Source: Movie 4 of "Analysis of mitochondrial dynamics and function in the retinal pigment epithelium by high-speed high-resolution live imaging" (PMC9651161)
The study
The authors use fast, high-resolution live imaging to examine mitochondrial shape, movement and function in the retinal pigment epithelium (RPE), in primary pig RPE cultures and in mouse RPE flatmounts.

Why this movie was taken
It is part of the work on contacts between mitochondria and other organelles. Living cells of a primary porcine RPE monolayer are filmed at 37°C; no drug treatment is mentioned. Cyan is mito-GCaMP5G, a transfected calcium sensor targeted to mitochondria (brighter when mitochondrial calcium rises); only transfected cells carry it. Blue is MitoTracker Deep Red (mitochondria); red is ER-Tracker (endoplasmic reticulum). Single merged panel, spinning disk confocal with a super-resolution module; the matching figure stills were deconvolved. Z-stacks were taken without delay, about 3.7 s each, for about 5 min; whether the frames are projections or single planes is not stated. Scale bar 1 µm (bottom left); clock in seconds (bottom right).

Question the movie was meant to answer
How is calcium distributed among the mitochondria, does it change over time, and how do any changes relate to the position of the ER?

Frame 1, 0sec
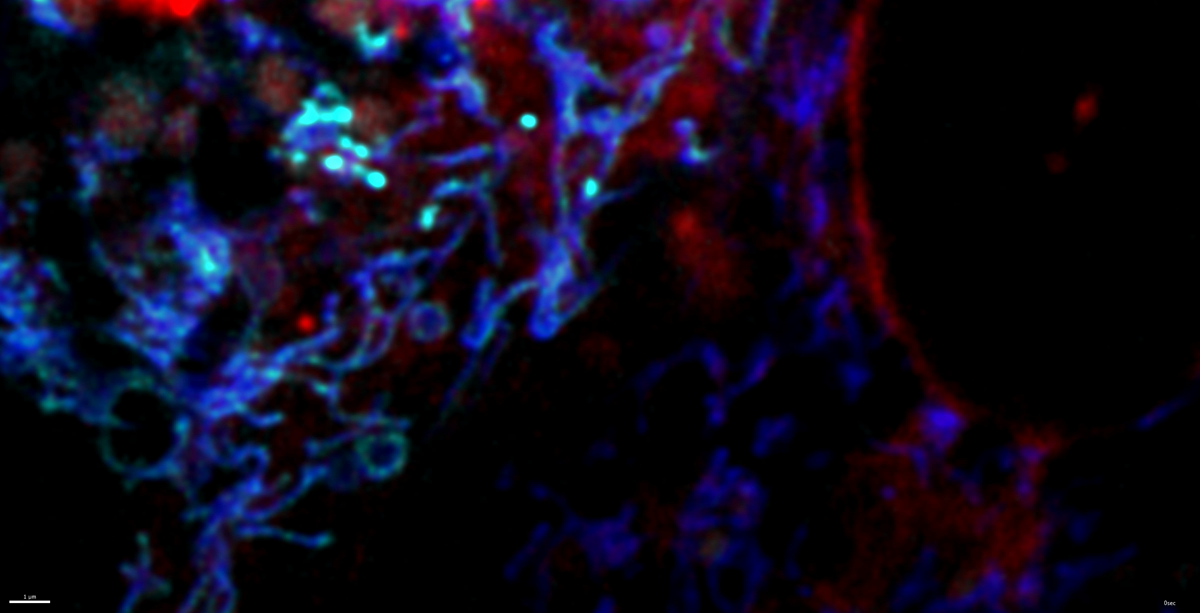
Retinal pigment epithelium cells rely on mitochondria to power transport and photoreceptor support, and calcium helps match that output to demand. In other cells, the ER releases calcium through IP3 receptors at close contacts, where local concentrations rise enough for the mitochondrial uniporter to take it up; exchangers then export it. The movie asks whether matrix calcium differs among mitochondria, and whether it changes with ER position.

Here a sensor-expressing cell holds a branched network of tubular mitochondria, plus several ring-shaped profiles about 1–2 µm across, either curled mitochondria or swollen ones seen in section. Mitochondria beside the large oval nucleus carry MitoTracker but little sensor signal, so they probably belong to an untransfected neighbour and say nothing about calcium. ER-Tracker outlines that nucleus, as expected because the nuclear envelope is continuous with the ER, and fills much of the cytoplasm between the sensor-positive tubules.

Mito-GCaMP5G is already uneven: most tubules are modest, while a cluster of short or rounded mitochondria and a few isolated spots are intense. These are probably high-calcium mitochondria, although locally concentrated sensor or a more alkaline matrix could also brighten them. ER lies near many dim tubules too, so proximity at this resolution does not by itself predict high calcium.

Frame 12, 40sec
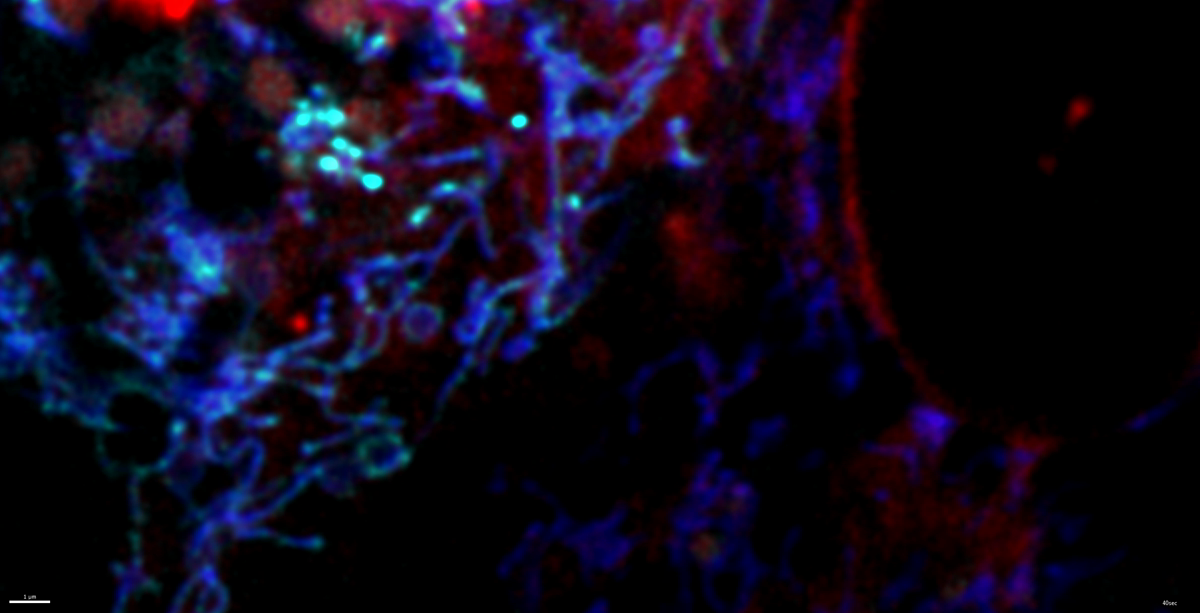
Matrix calcium in this cell appears to be set mitochondrion by mitochondrion and to hold for tens of seconds. The mito-GCaMP5G-bright cluster and one compact spot stay intense for the whole 40 s while nearby tubules remain modest, so no wave crosses the network. Brief spikes would have faded, so these bodies are probably in sustained calcium overload or carry concentrated sensor; they sit at the display ceiling, so smaller changes in them would be hidden. The compact spot is not clearly free: a thin MitoTracker thread reaches toward it. The exception is the bright body beside the long tubule: it stays strong until about 36 s, then is smaller and weaker at 40 s. Calcium export could explain this, but so could movement out of focus, since it also shifts slightly. The ER around it shows no clear matching change.

The network also remodels. The swollen end of the long branched mitochondrion narrows, stretches outward, and leaves a knob that looks nearly separate, perhaps early fission, though a thin link may be unresolved. A beaded thread now runs from the largest, 2 µm ring to the branch below, having either extended or entered focus.

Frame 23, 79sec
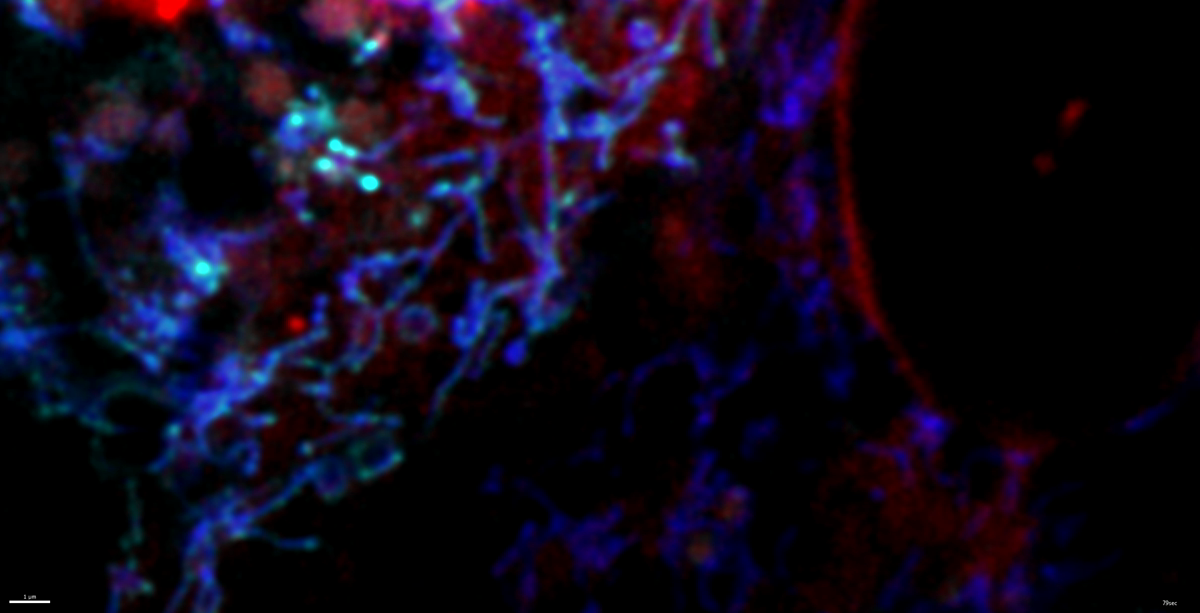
A calcium-loaded mitochondrial tip now appears to break away and dock on another mitochondrion. By 54–61 s the supposedly isolated mito-GCaMP5G-bright body sits at the end of a thin MitoTracker-positive thread. By about 64 s it has left that thread, whose tip stays behind, and lies 0.7 µm away against the long tubule; by 68 s it is gone. Beads in the branch on the other side of the tubule brighten at 64–75 s, then largely settle. Fission of the tip followed by fusion or calcium handover would fit, but the rise is modest and overlaps earlier flicker, and rapid export or movement out of focus could also remove the body. ER-Tracker surrounds the path but shows no new strand forming at either end.

Elsewhere calcium signals change independently. The elongated body near the curved tubule fades in place between about 61 and 79 s, consistent with export, and the upper cluster members dim while the lower ones stay bright. A mitochondrion in the dense group farther left condenses into a brighter compact spot and holds, which argues against bleaching alone.

The knob rounds up on a thin neck without a calcium rise. Complete fission remains unproven.

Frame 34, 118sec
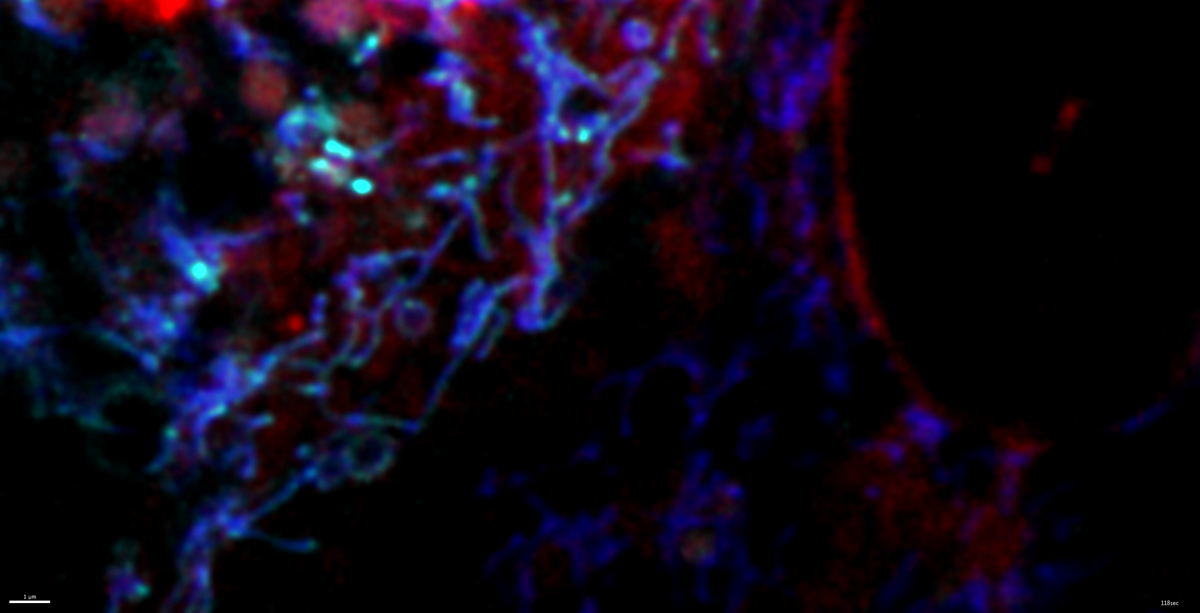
The network is now joining up more than it is breaking, while a new calcium hotspot appears. The knob stays on its neck until about 100 s, then pulls back into its parent mitochondrion by about 104 s. This weakens the early-fission reading: it was more likely a reversible protrusion. By 118 s a tubule tip meets the thread above the sensor-rimmed ring, and another branch appears continuous with the long tubule, consistent with fusion, though overlap could look the same.

Below the upper branch, a mito-GCaMP5G spot appears at about 86 s. By 97 s an intense one lies about 0.8 µm away on the branch itself, then settles at its lower edge. It lies beside the bead that flickered when the earlier body docked. Probably a small mitochondrion moved there and took up calcium, although uptake within the branch or arrival from another focal plane is possible. The connected tubule stays modest, so the rise remains local.

ER-Tracker shows no clear new contact there. It has, however, become about a quarter stronger across the cell's central cytoplasm while the nuclear outline fades, which suggests a slow focal change. The lower members of the older bright cluster persist, favouring sustained load or concentrated sensor.

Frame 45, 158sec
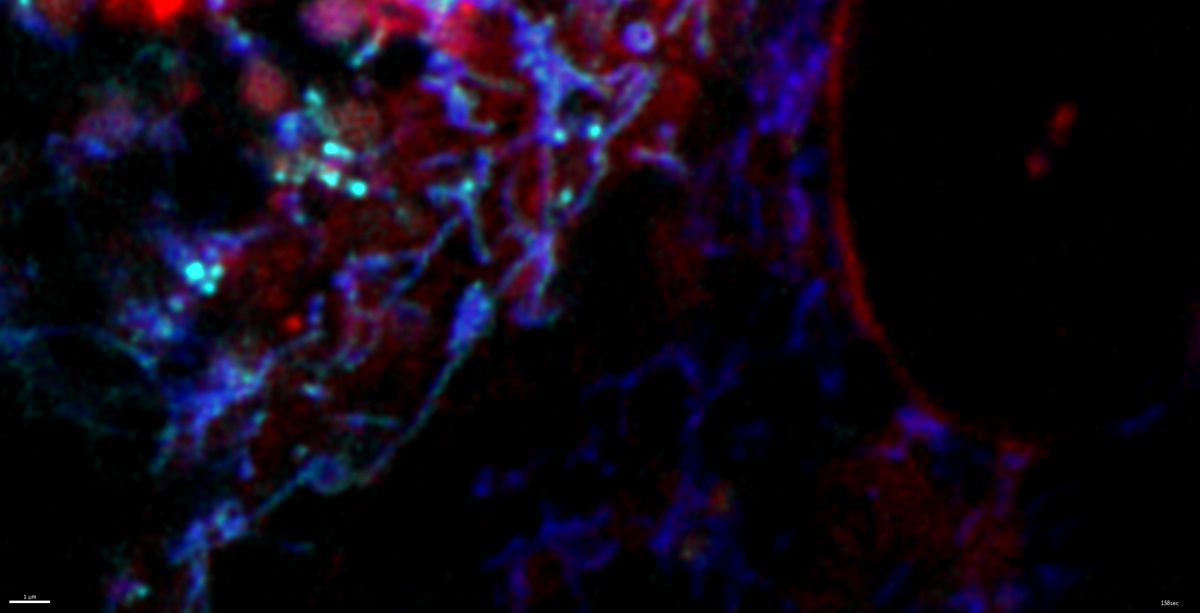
Several mitochondria are gaining matrix calcium at separate points, while the bulk of the connected network stays modest. The hotspot on the upper branch dims at about 140 s and is bright again by 147 s on or beside the neighbouring tubule. It is now about 0.8 µm from its fainter partner, which flickers rather than rising steadily. Another spot, in the gap beside the long tubule, strengthens. From about 150 s a bead at a junction of the neighbouring branched mitochondrion also brightens. In the dense group, two neighbours of the bright body that were already visible as faint bodies become intense by about 150–158 s, making a triplet. Local uptake by existing small mitochondria explains this without requiring new fission, though better focus could contribute. ER-Tracker surrounds some sites but shows no clear new contact preceding the rises.

The parallel strands at the end of the long tubule condense into one club, probably by folding or fusion, without a strong calcium rise. The sensor-rimmed ring fades or leaves focus by about 151 s while a smaller neighbouring ring sharpens, and a tubule now runs from the club toward the lower swelling. The earlier contact with the thread above the ring is gone, so that apparent fusion was probably transient contact or overlap.

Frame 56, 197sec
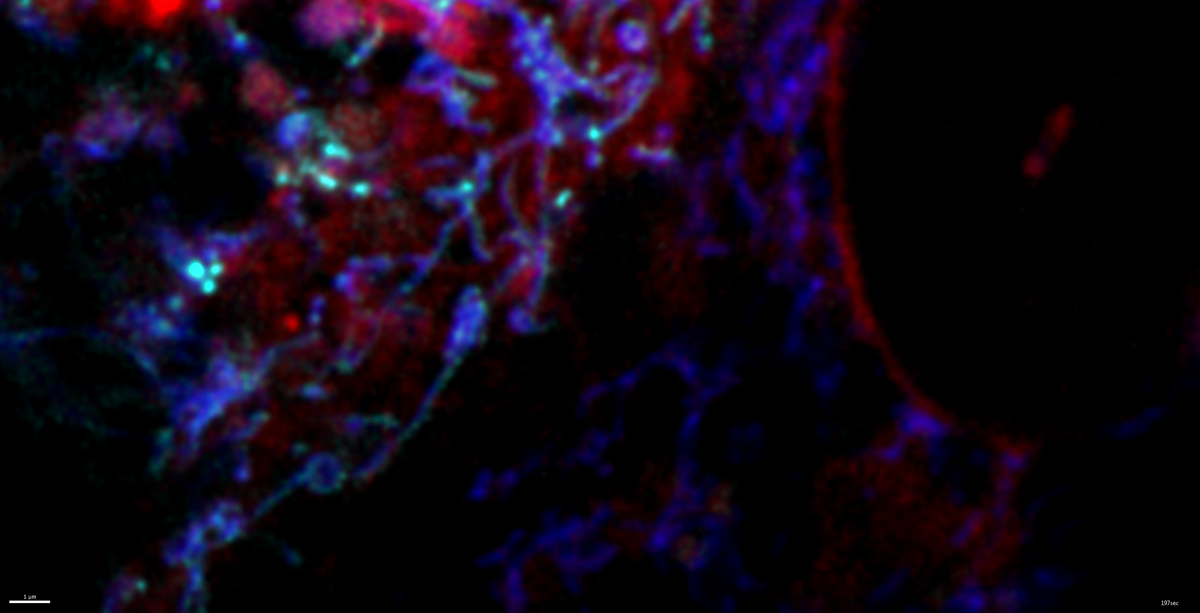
Matrix calcium is now mostly held at existing hotspots, while the network between two of them breaks. The mito-GCaMP5G spot at the edge of the upper branch stays bright, whereas its partner remains a modest, flickering bead.

The curved tubule that ran from the upper hotspot toward the base of the long tubule is continuous at 161 s but has a gap at 165 s. A stub stays on the upper side and the lower end shortens over the next 10–20 s. A sudden gap with both ends still visible favours fission and retraction over simple loss of focus, although the lower remnant then fades gradually. In other cells ER often marks fission sites, but no ER strand is visibly seen to cross here. The lower spot had lain beside this tubule rather than on it, and it now stands out as a short, bright, isolated rod.

The bead on the branched mitochondrion stays bright without lighting its arms evenly, so its signal is confined despite apparent continuity. A strand from that mitochondrion to the upper network also becomes clearer. The triplet persists, supporting sustained load or concentrated sensor. ER-Tracker continues to strengthen through the central cytoplasm, without matching any one hotspot.

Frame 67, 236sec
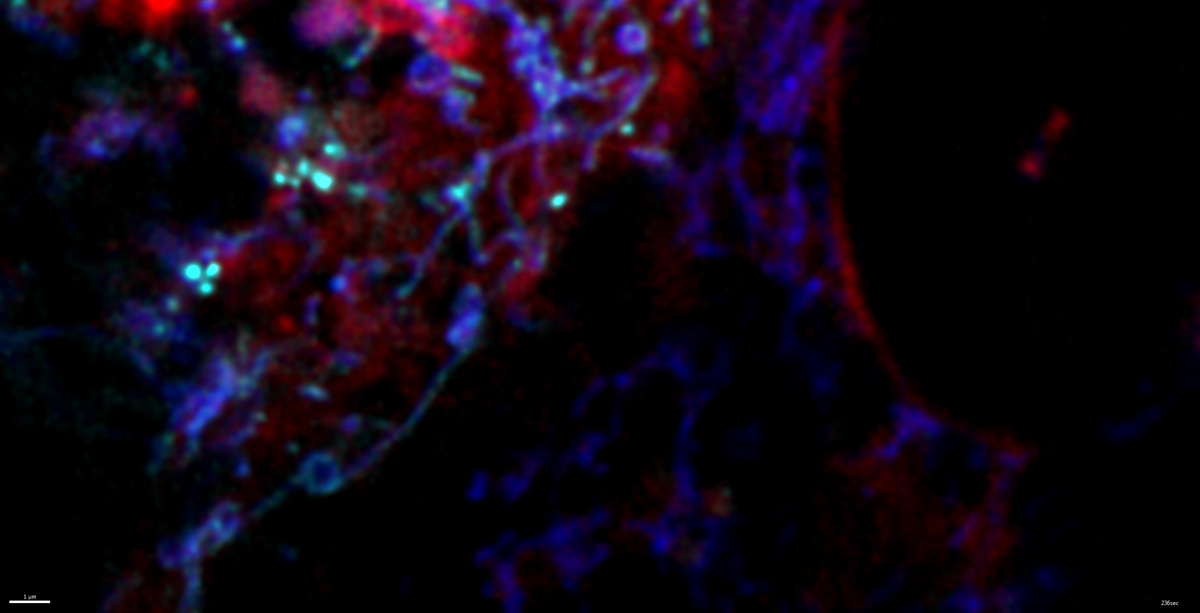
Matrix calcium is being redistributed within existing hotspots, and one of them is on the move. In the bright cluster, the upper member and its right-hand neighbour dim from about 222 s as a lower body becomes larger and more intense by 229–236 s. The junction bead of the branched mitochondrion broadens into a bright patch by about 222 s, yet its arms stay modest, so calcium or sensor is probably held back by a constriction or an internal barrier. The isolated rod shortens into a compact, intense body, and the triplet members stay bright.

The upper-branch spot drops abruptly at about 204 s, stays modest until 225 s and is bright again at 229 s. It is then found stepwise farther from the branch at 233 and 236 s, about 1 µm away and dimmer. The intermediate position makes transport of one small mitochondrion more likely than two unrelated spots, though focus shifts could contribute to its dimming.

Farther along the upper network, a mitochondrion becomes a clear ring by about 204 s, by curling or swelling, without a strong sensor rise. The hooked lower tubule fades in both mitochondrial signals while the dense ER just above it persists. Focal drift probably contributes, so ER retreat cannot be inferred.

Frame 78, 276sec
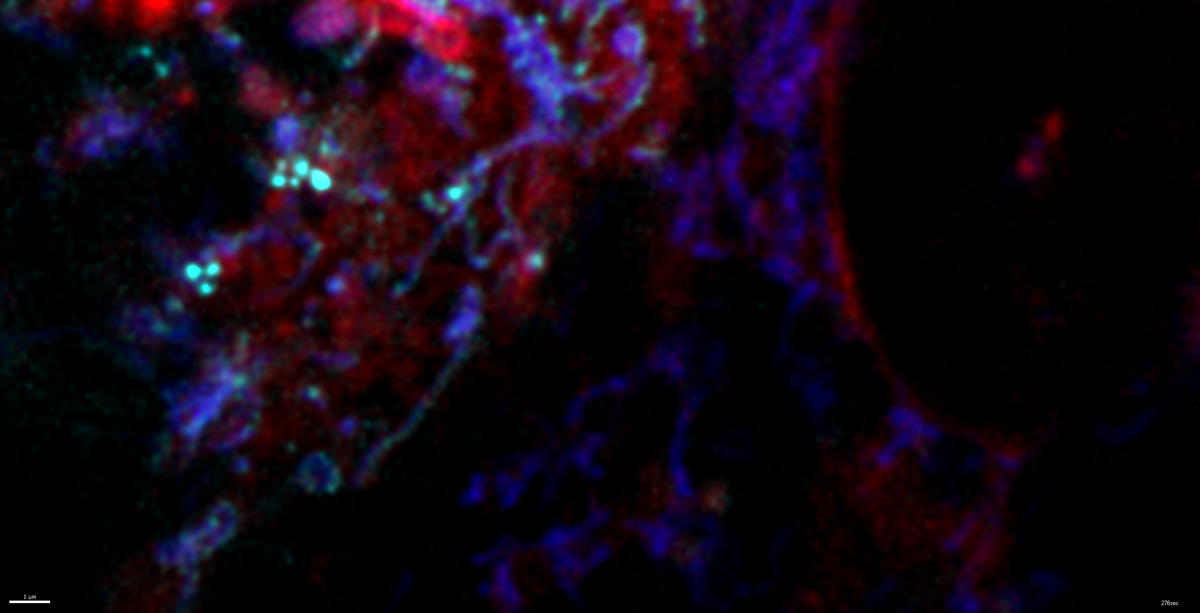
A highly calcium-loaded mitochondrion now moves through the cell, docks and loses signal. The isolated compact body holds its position and mito-GCaMP5G brightness until about 262 s, is partway along at 265 s, and lies about 1.3 µm from its start at 269 s, against the base of the curved tubules. By 272 s it is clearly dimmer. So fast a run, with an intermediate position, probably reflects motor-driven transport of one body. Its fall just after contact resembles the earlier docking on the long tubule; calcium or content passing into the tubule could explain it, but the adjoining tubule barely brightens, so export or defocus remains possible. ER-Tracker around the docking site is only slightly denser than around the starting site, so reaching ER cannot by itself explain the change.

The former upper-branch spot is bright again by 240 s in its new place, more than 1 µm from the branch, holds to about 258 s and is lost by 265 s. The junction patch condenses into a compact spot without brightening its arms, supporting confinement. The triplet and lower cluster persist, while the cluster's upper member fades.

The thread from the club still shows but ends short of the ring from about 265 s, and the thread on the ring's other side fades as the ring dims. Fission is possible but unproven.

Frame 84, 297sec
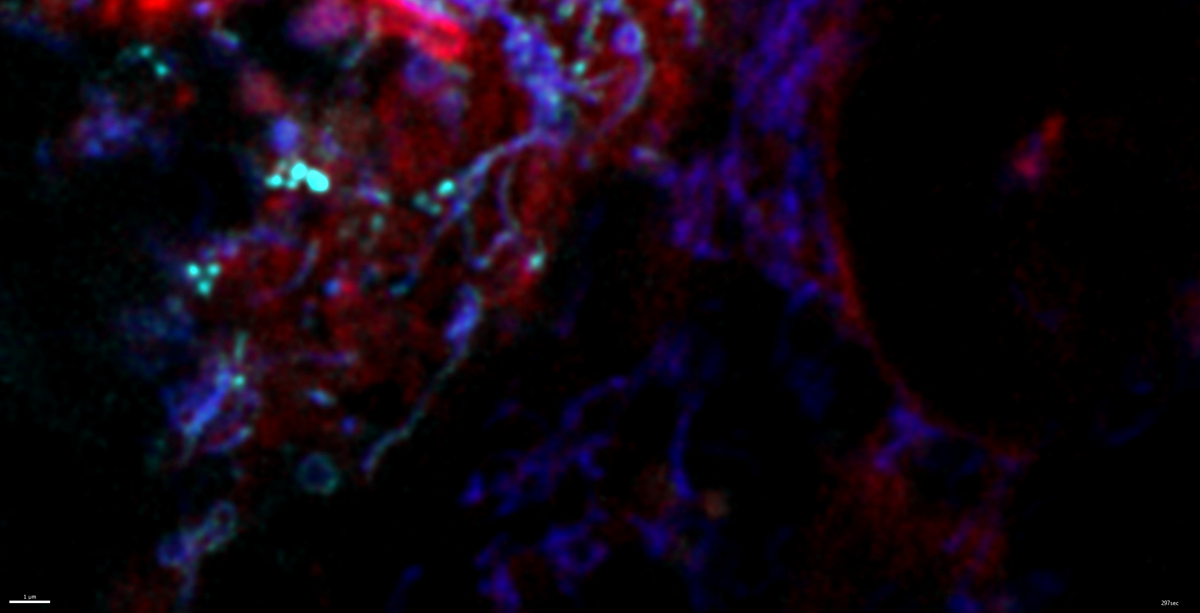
The junction hotspot loses part of its matrix calcium signal, and its separation from the tubule gives a simpler explanation for its apparent confinement. Its mito-GCaMP5G stays intense until about 279 s, drops by 283 s and only partly recovers, while it shifts off the branch and its fainter neighbours resolve as separate beads. I earlier favoured a constriction or internal barrier, but small mitochondria lying against the tubule now seem at least as likely. Brief focal drift could contribute to the dip.

In the bright cluster, two neighbours join by about 279 s and remain joined, through close contact or fusion. The triplet persists, slightly weaker by 297 s. The body at the ER-rich base of the curved tubules stays put with only modest signal, so dense ER nearby does not reload it. A small bead brightens on the mitochondrion in the dense lower group from about 283 s, without a visible ER change. Calcium differences therefore remain local, with no network-wide wave.

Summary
RPE mitochondria use matrix calcium to tune energy output; in other cells, ER contacts deliver it (PMC6700175) and exchangers remove it. Here the sensor-expressing cell kept a few small, intense mito-GCaMP5G bodies beside a modest tubular network, without a network-wide calcium wave. One cluster stayed bright from 0 to 297 s, though its members changed. Elsewhere, hotspots were temporary and mobile. A body beside the long tubule weakened from 40 s. Another left the tip of a thin mitochondrial thread, touched the long tubule at 64 s and was gone by 68 s, while beads just across the tubule brightened briefly. A new hotspot lit the upper branch from about 97 s and later moved more than 1 µm away. In the dense group, two faint neighbours joined a bright body to make a triplet by 158 s. A junction body brightened from about 150 s, then partly dimmed after 279 s.

The network remodelled meanwhile. A knob extended and retracted by about 104 s, parallel strands condensed into a club by 158 s, and a curved tubule broke at 165 s. Local uptake and export probably explain much of the signal change, but transport, sensor concentration, matrix pH and slow focal drift could also contribute. Late loss of tubules is probably partly focal or bleaching.

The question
The movie answers partly. It clearly shows uneven mito-GCaMP5G: intense compact bodies beside modest tubules throughout. It also shows local changes over time, including the triplet members brightening by 158 s. Calcium change is the likely cause, but is not proven for each spot.

The authors describe a calcium transfer between mitochondrial strands mediated by the ER. The best candidates here are two dockings: at 64–68 s on the long tubule, followed by brief brightening across it, and at 269–272 s at the base of the curved tubules, where the adjoining tubule barely brightened. They fit transfer but do not prove it.

The relation to ER is unresolved. Around the long tubule and its neighbours, ER-Tracker beside hotspots is on average no stronger than beside dim mitochondria, and no clear ER rearrangement preceded brightening. ER-Tracker in the central cytoplasm rose by about 40% over the movie as the nuclear outline and mitochondrial signals faded, which looks more like focal change and bleaching than a response at particular mitochondria. Proximity alone therefore does not predict calcium load; functional contacts are below this resolution.

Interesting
First, intense bodies detach, travel and dim soon after touching another mitochondrion. They may hand over calcium or matrix contents, or be damaged tips pinched off for disposal; in other cells, fission near mitochondrial ends separates damaged material for mitophagy (PMC13486221). Confidence is moderate for the detachment and docking, low for the cause. Matrix photoactivation, a calcium-insensitive matrix marker, a pH control, a membrane-potential dye and mitophagy markers would separate these.

Second, the knob that stretched out from about 40 s and retracted by 104 s suggests that protrusion need not end in fission, whereas the curved tubule did appear to break at 165 s. Pulling may be matched by membrane scission only at some sites. Confidence is moderate. Imaging Drp1 and microtubules, with photoactivation to test continuity, would distinguish these.

Third, mitochondria form rings that persist without strong calcium signal; one linked to the club by a thread at 236 s appears isolated at 297 s. They could be curled tubules or swollen mitochondria, perhaps from stress or illumination. Confidence is low. Volumetric imaging, correlative electron microscopy and reduced light exposure would help.

